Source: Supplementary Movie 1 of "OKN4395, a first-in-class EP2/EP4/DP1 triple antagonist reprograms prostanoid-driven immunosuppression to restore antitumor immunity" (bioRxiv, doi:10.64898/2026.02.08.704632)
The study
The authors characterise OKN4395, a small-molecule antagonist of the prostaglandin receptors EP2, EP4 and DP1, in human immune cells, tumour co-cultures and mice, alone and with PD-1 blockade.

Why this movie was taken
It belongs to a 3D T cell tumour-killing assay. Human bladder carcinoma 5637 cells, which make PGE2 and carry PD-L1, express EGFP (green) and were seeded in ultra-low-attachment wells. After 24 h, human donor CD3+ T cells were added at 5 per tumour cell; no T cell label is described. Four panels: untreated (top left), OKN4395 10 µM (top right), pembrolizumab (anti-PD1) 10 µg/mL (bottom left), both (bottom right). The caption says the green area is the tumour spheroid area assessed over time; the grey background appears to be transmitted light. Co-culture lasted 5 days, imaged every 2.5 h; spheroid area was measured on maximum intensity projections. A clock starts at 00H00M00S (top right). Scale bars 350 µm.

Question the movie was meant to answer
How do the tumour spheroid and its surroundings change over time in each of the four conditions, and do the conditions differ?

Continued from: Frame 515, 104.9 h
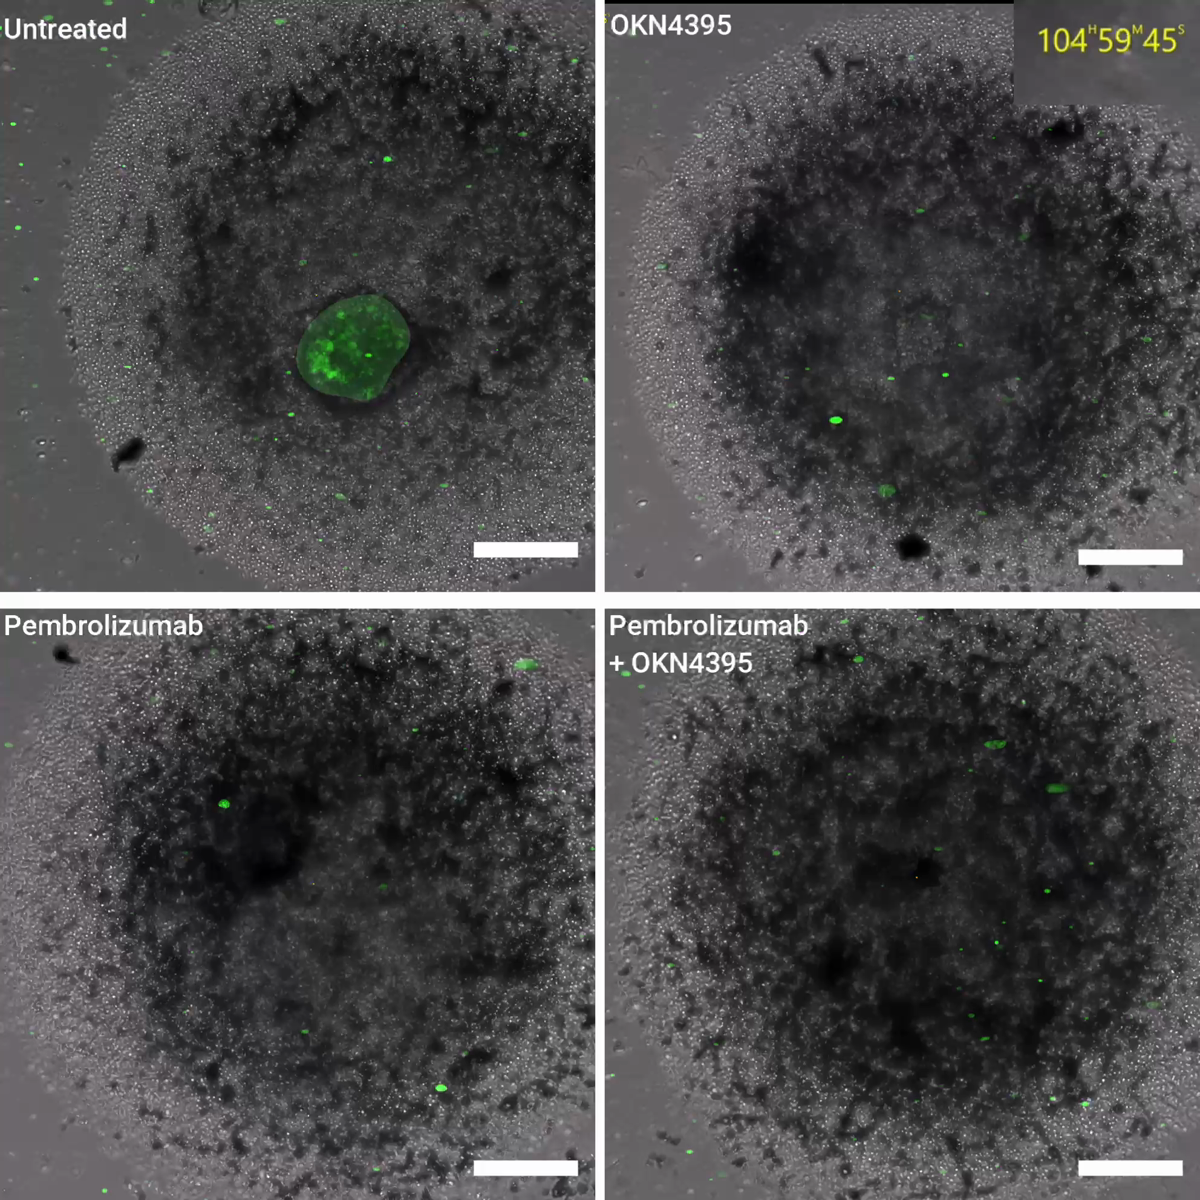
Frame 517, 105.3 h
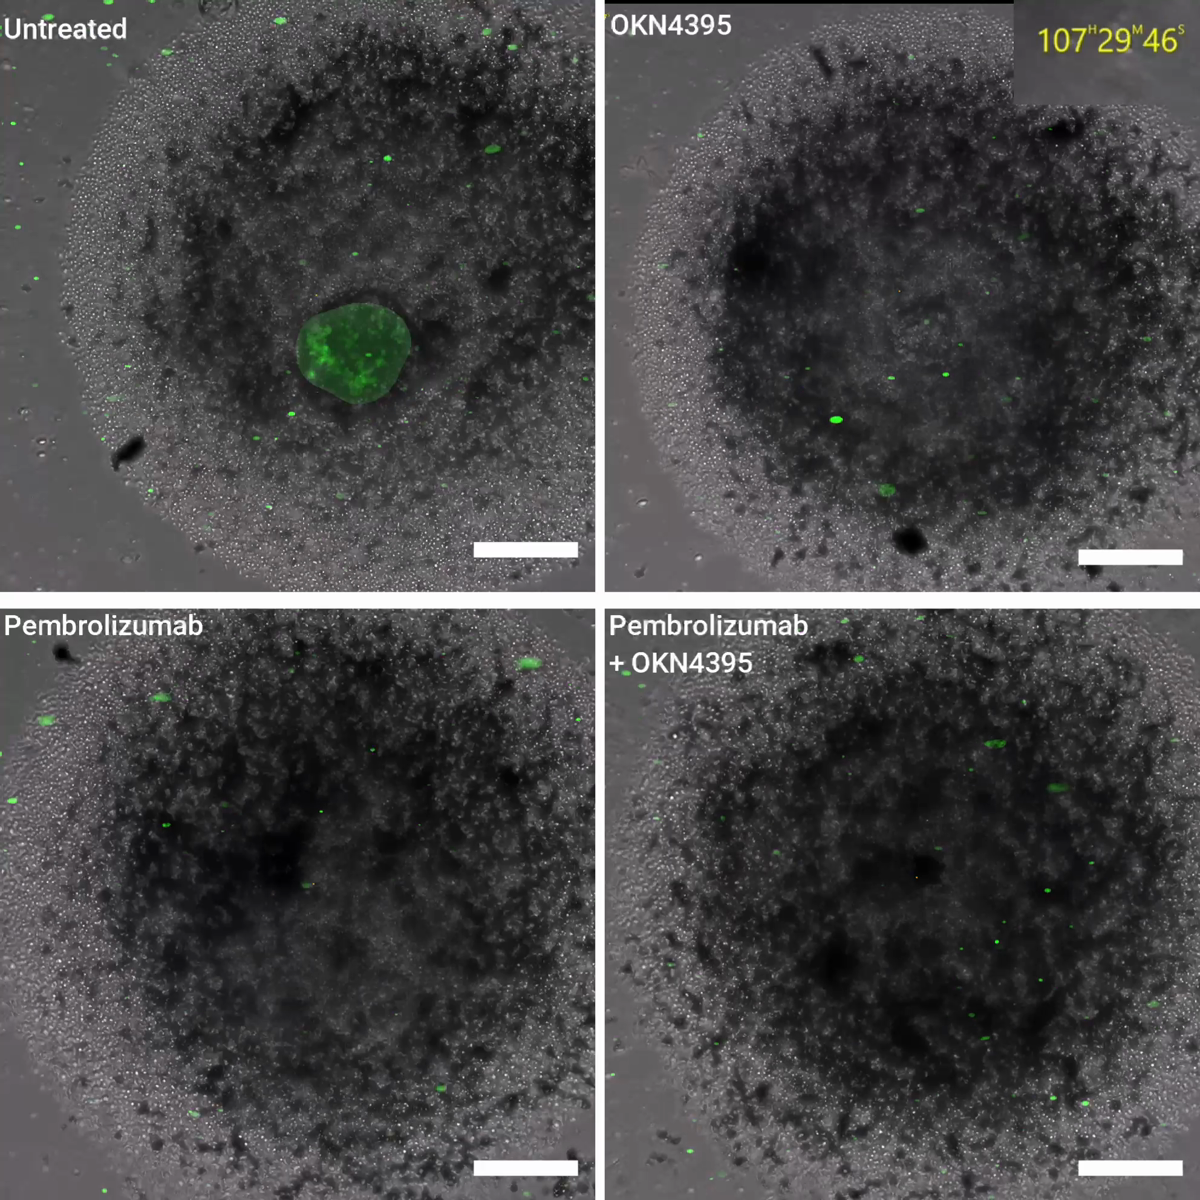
The untreated tumour still survives T cell attack in this single 2.5 h step (105 to 107.5 h on the clock). Its EGFP-positive body stays about 380 µm across at its longest and its cells remain bright. The shallow notch has filled in, which supports transient cell cover or mask variation rather than a patch of killed tumour.

The only marked change is with pembrolizumab, where the compact dark mass loses its rounded outline and becomes a smaller, diffuse dark patch about 80 µm closer to the well's centre. It was probably a loose pile of T cells and debris that slumped or was pulled apart by crawling cells. Loose EGFP-positive objects there dim or disappear while others appear at the sheet's edge, but nearly all of those now visible occupy places already marked on the first day, so a focus change is likelier than drift or a burst of killing.

The combination well barely changes. With OKN4395, one EGFP-positive cell still shows within the patch of refractile cells at the former tumour site, so a few tumour cells probably survive there; one step cannot show regrowth.

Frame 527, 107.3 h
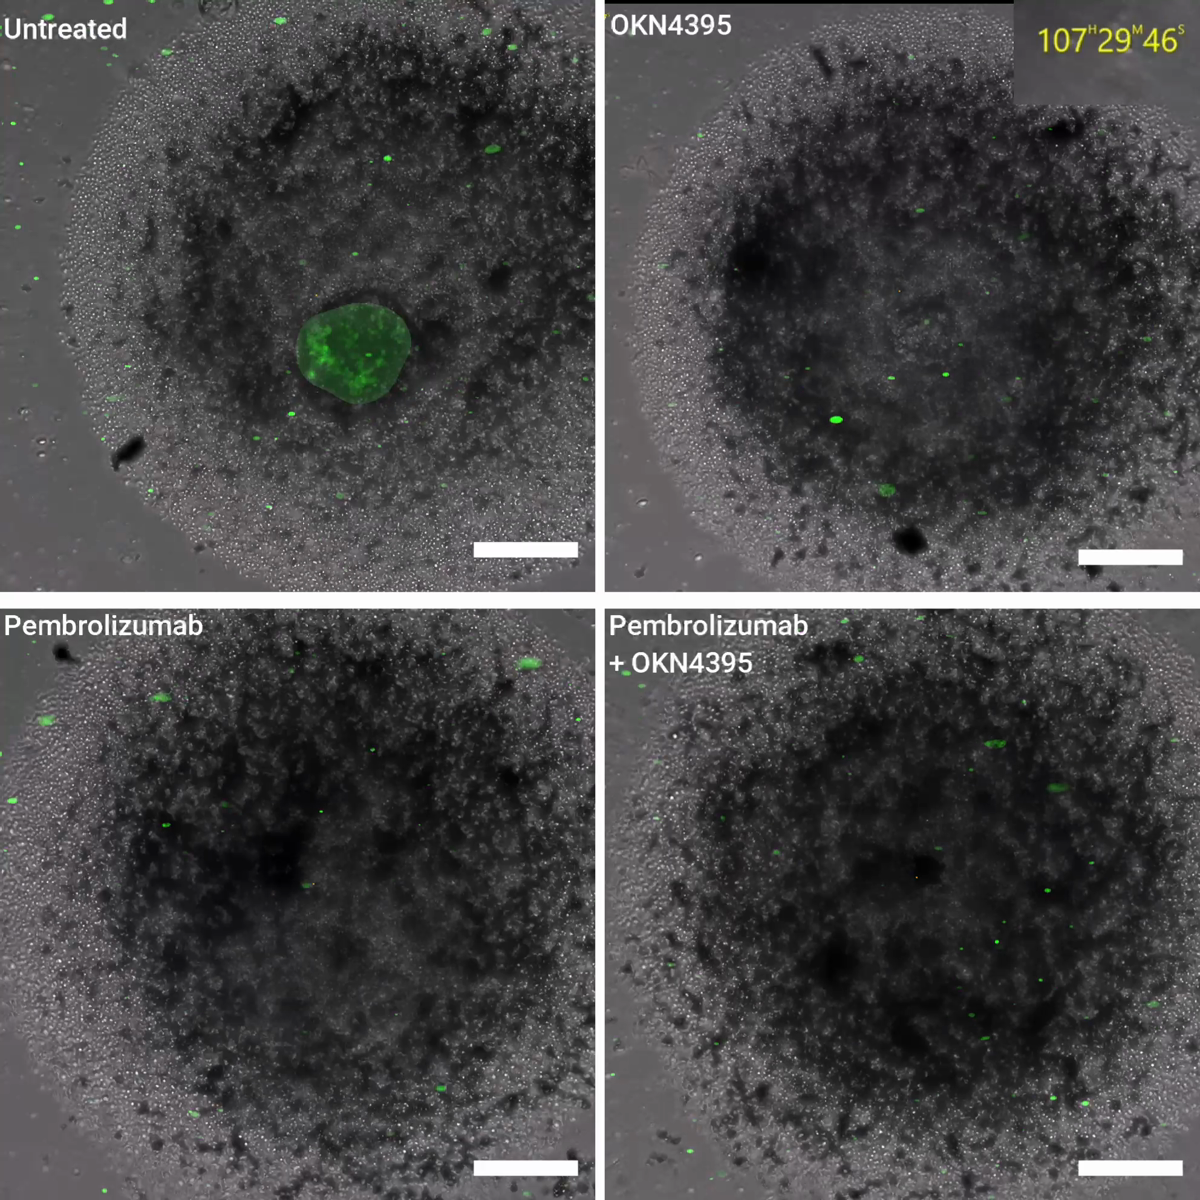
No biological time has passed: the clock still reads about 107.5 h, and every tumour cell, loose EGFP-positive object and T cell clump stays where it was, so this is the same time point held on screen. The stillness cannot show that the untreated tumour has stabilised or that the T cells have stopped moving or killing.

The state of the four wells therefore stands as before. Only the untreated spheroid keeps a large EGFP-positive body, up to about 380 µm across with bright cells. The three treated wells hold dark, clumped sheets of probable T cells and debris. With OKN4395 at least one EGFP-positive cell remains at the former tumour site, a likely survivor. The other scattered EGFP-positive objects have mostly kept the same places since the first day, so they are probably stuck cells or debris and say little about surviving tumour.

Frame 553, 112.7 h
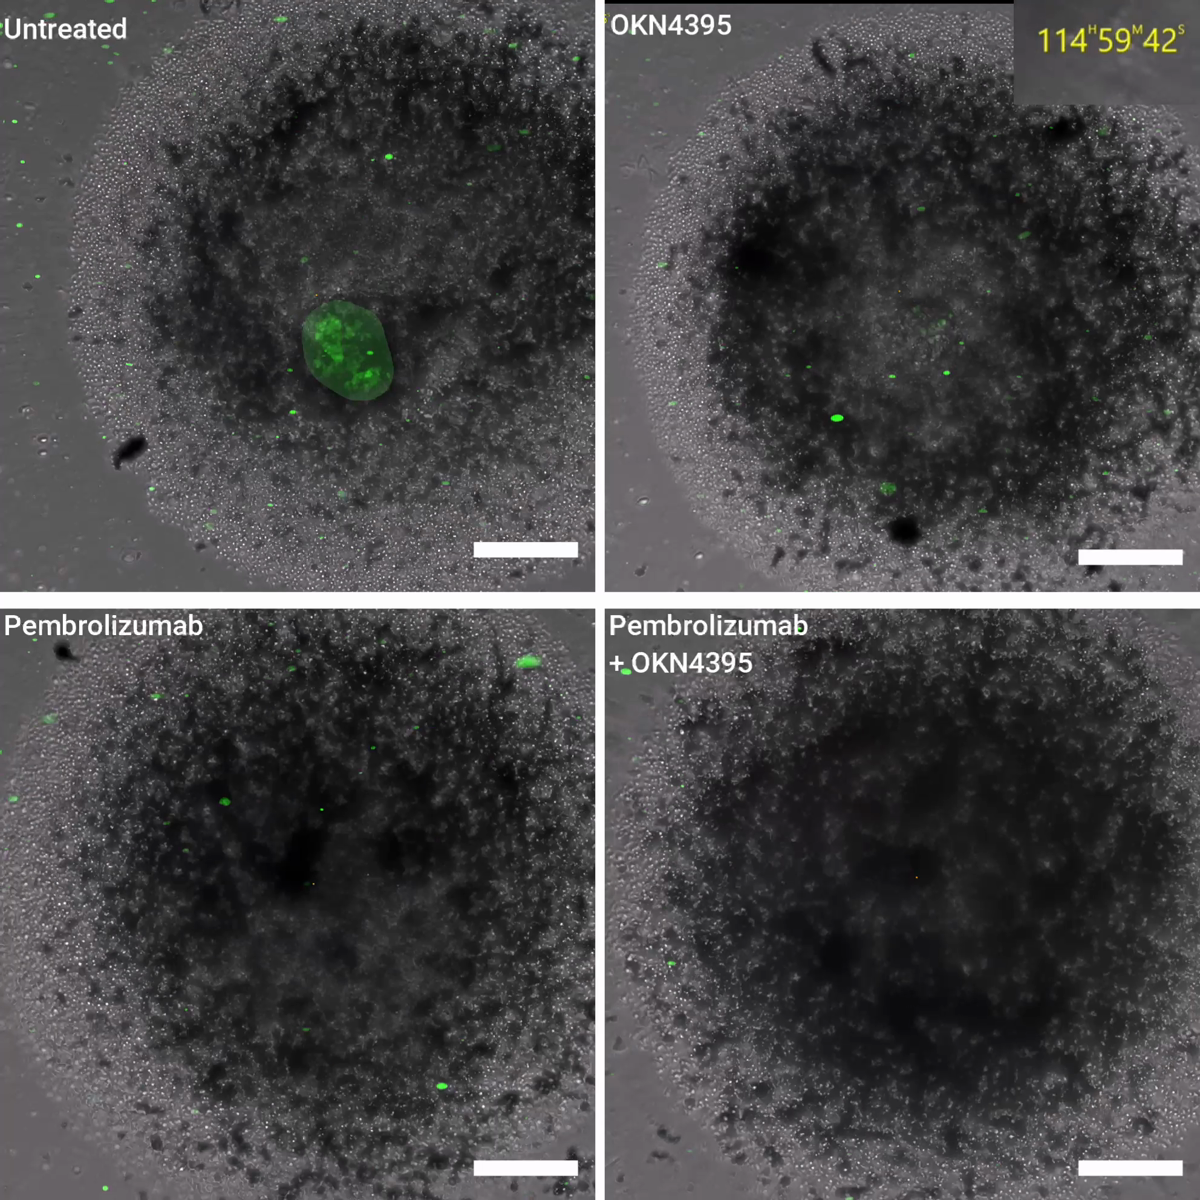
The untreated tumour loses EGFP area again after holding steady, so T cells may have resumed eroding it. Between 110 and 112.5 h on the clock one flank recedes, and by 115 h the body has become an oval of roughly 350 by 280 µm, about a fifth to a quarter smaller in area. The reduction lasts two time points, but earlier notches filled in, so overlying T cells or a mask change could still explain it. Bright cells persist inside, so a living core probably remains.

With OKN4395, the EGFP-positive group at the former tumour site becomes clearer, a cluster of several cells spread over about 130 µm by 115 h. The cells change arrangement between time points, unlike the fixed loose objects, so they are probably surviving tumour cells; growth, better focus or thinning cover could each make them more visible. No tumour EGFP body returns with pembrolizumab or the combination. With pembrolizumab, loose EGFP-positive objects vanish and T cells look rod-like at 110 h as the image blurs, then both effects reverse by 112.5 h. The same pattern follows in the combination well, so its near-total loss of loose EGFP-positive objects is probably focus, not a burst of killing.

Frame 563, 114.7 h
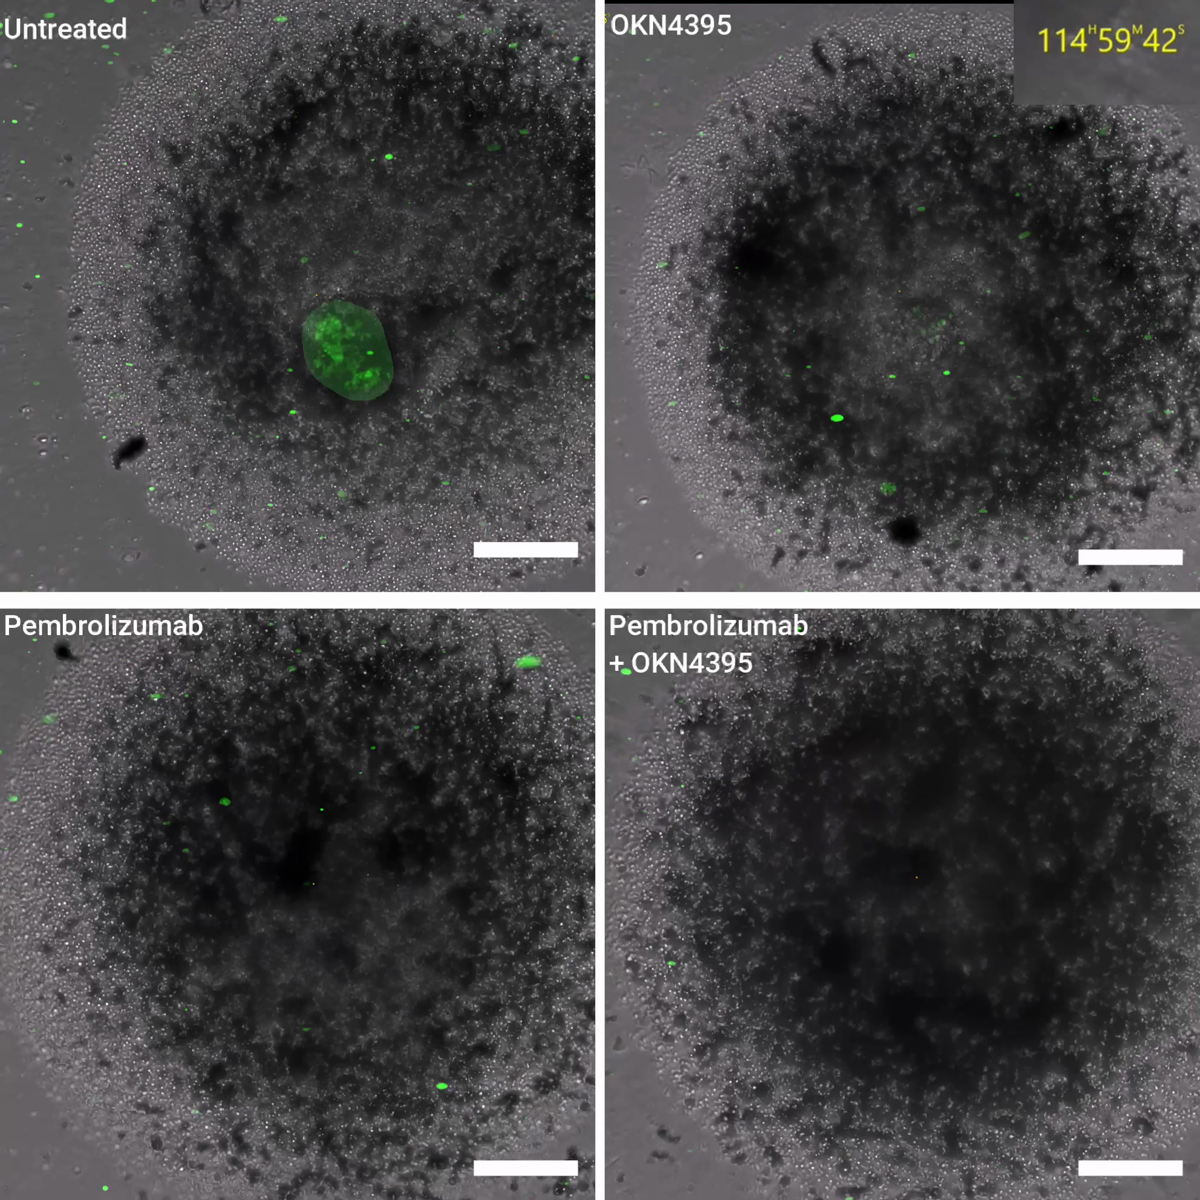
No biological time has passed. The clock still reads about 115 h, and every tumour cell, loose EGFP-positive object and T cell clump stays in place, so this is the same time point held on screen. It cannot show whether the latest loss of EGFP area in the untreated tumour will last, or whether T cells are still killing.

The wells therefore stand as before. Only the untreated tumour keeps a large EGFP-positive body, about 350 by 280 µm, with bright cells inside. The OKN4395 well holds a faint cluster of EGFP-positive cells near its centre, at the former tumour site, so a small group of tumour cells probably persists there without forming a spheroid. Its brighter loose objects have not moved since the first hours and are probably stuck cells or debris.

Across the movie, blocking either brake is followed by faster tumour loss than leaving both in place, with the combination losing its EGFP first. With one well shown per condition, that order is suggestive rather than proof of synergy.

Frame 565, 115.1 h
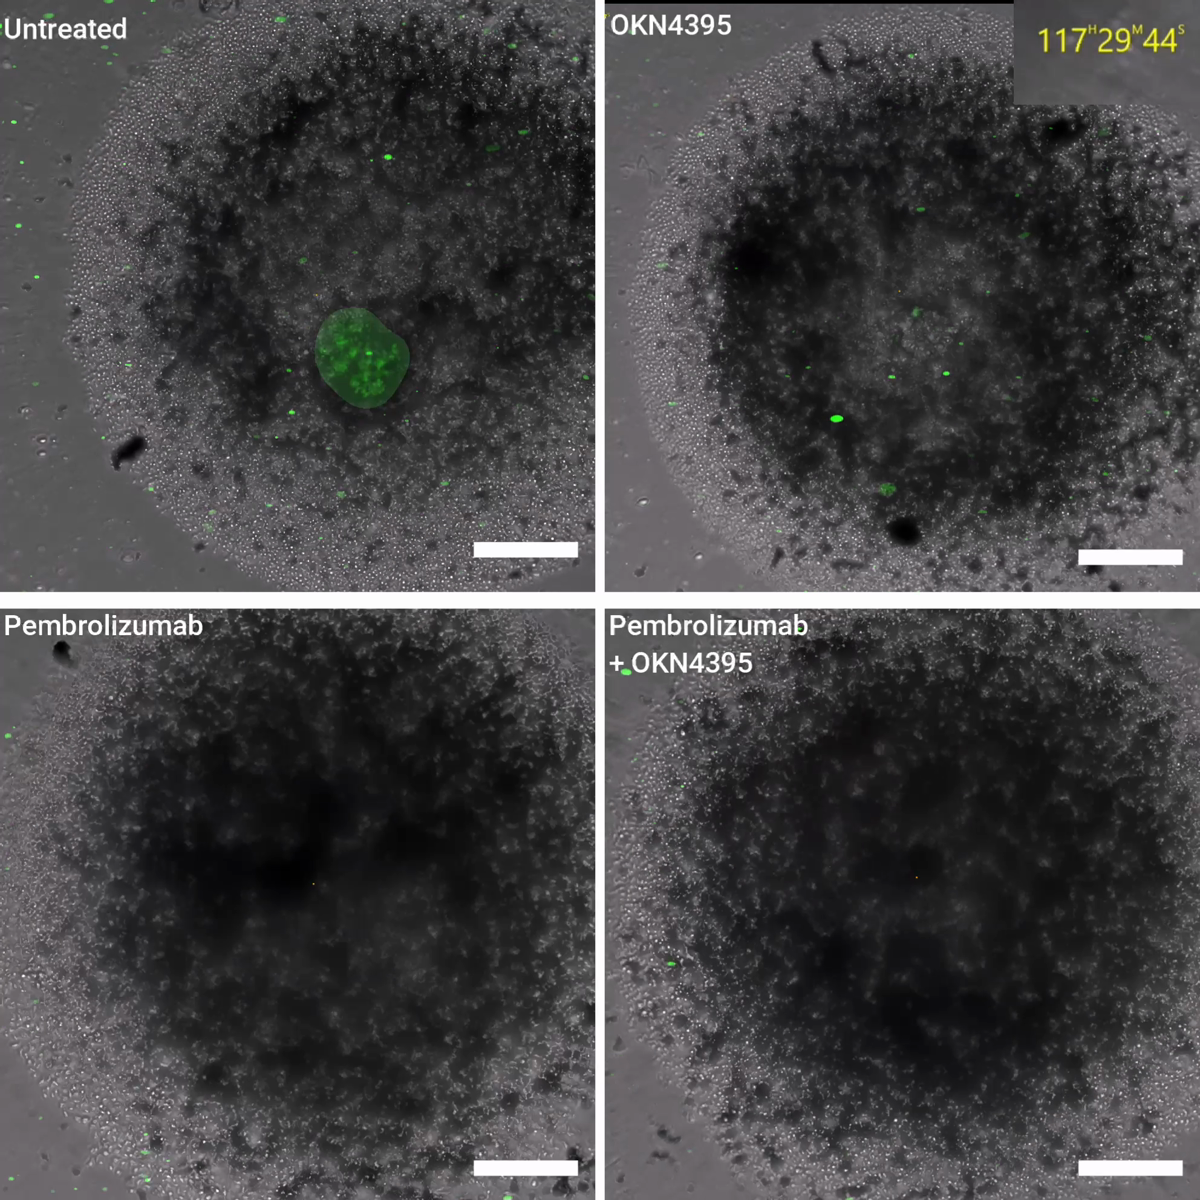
The untreated tumour shows no further loss in this single 2.5 h step (115 to 117.5 h on the clock), so any T cell erosion has paused or is too slow to see. Its EGFP-positive body measures about 350 by 290 µm, slightly rounder and unchanged in area. It does not regain its earlier 380 µm width, which makes real tumour loss or compaction somewhat likelier than brief T cell cover. The body moves about 50 µm and its bright cells are rearranged, probably because crawling T cells pushed or turned a loosely held spheroid.

With pembrolizumab, nearly all loose EGFP-positive objects vanish as T cells turn rod-like and the sheet blurs. This matches the reversible focus change at 110 h, so it is not evidence of killing or T cell polarisation. With OKN4395, the surviving group at the former tumour site rearranges: its scattered faint cells give way to one brighter EGFP-positive cell or small clump, with no loss of total EGFP-positive area. Turning of a small loose cluster could do this, so late death is not shown. The combination well barely changes.

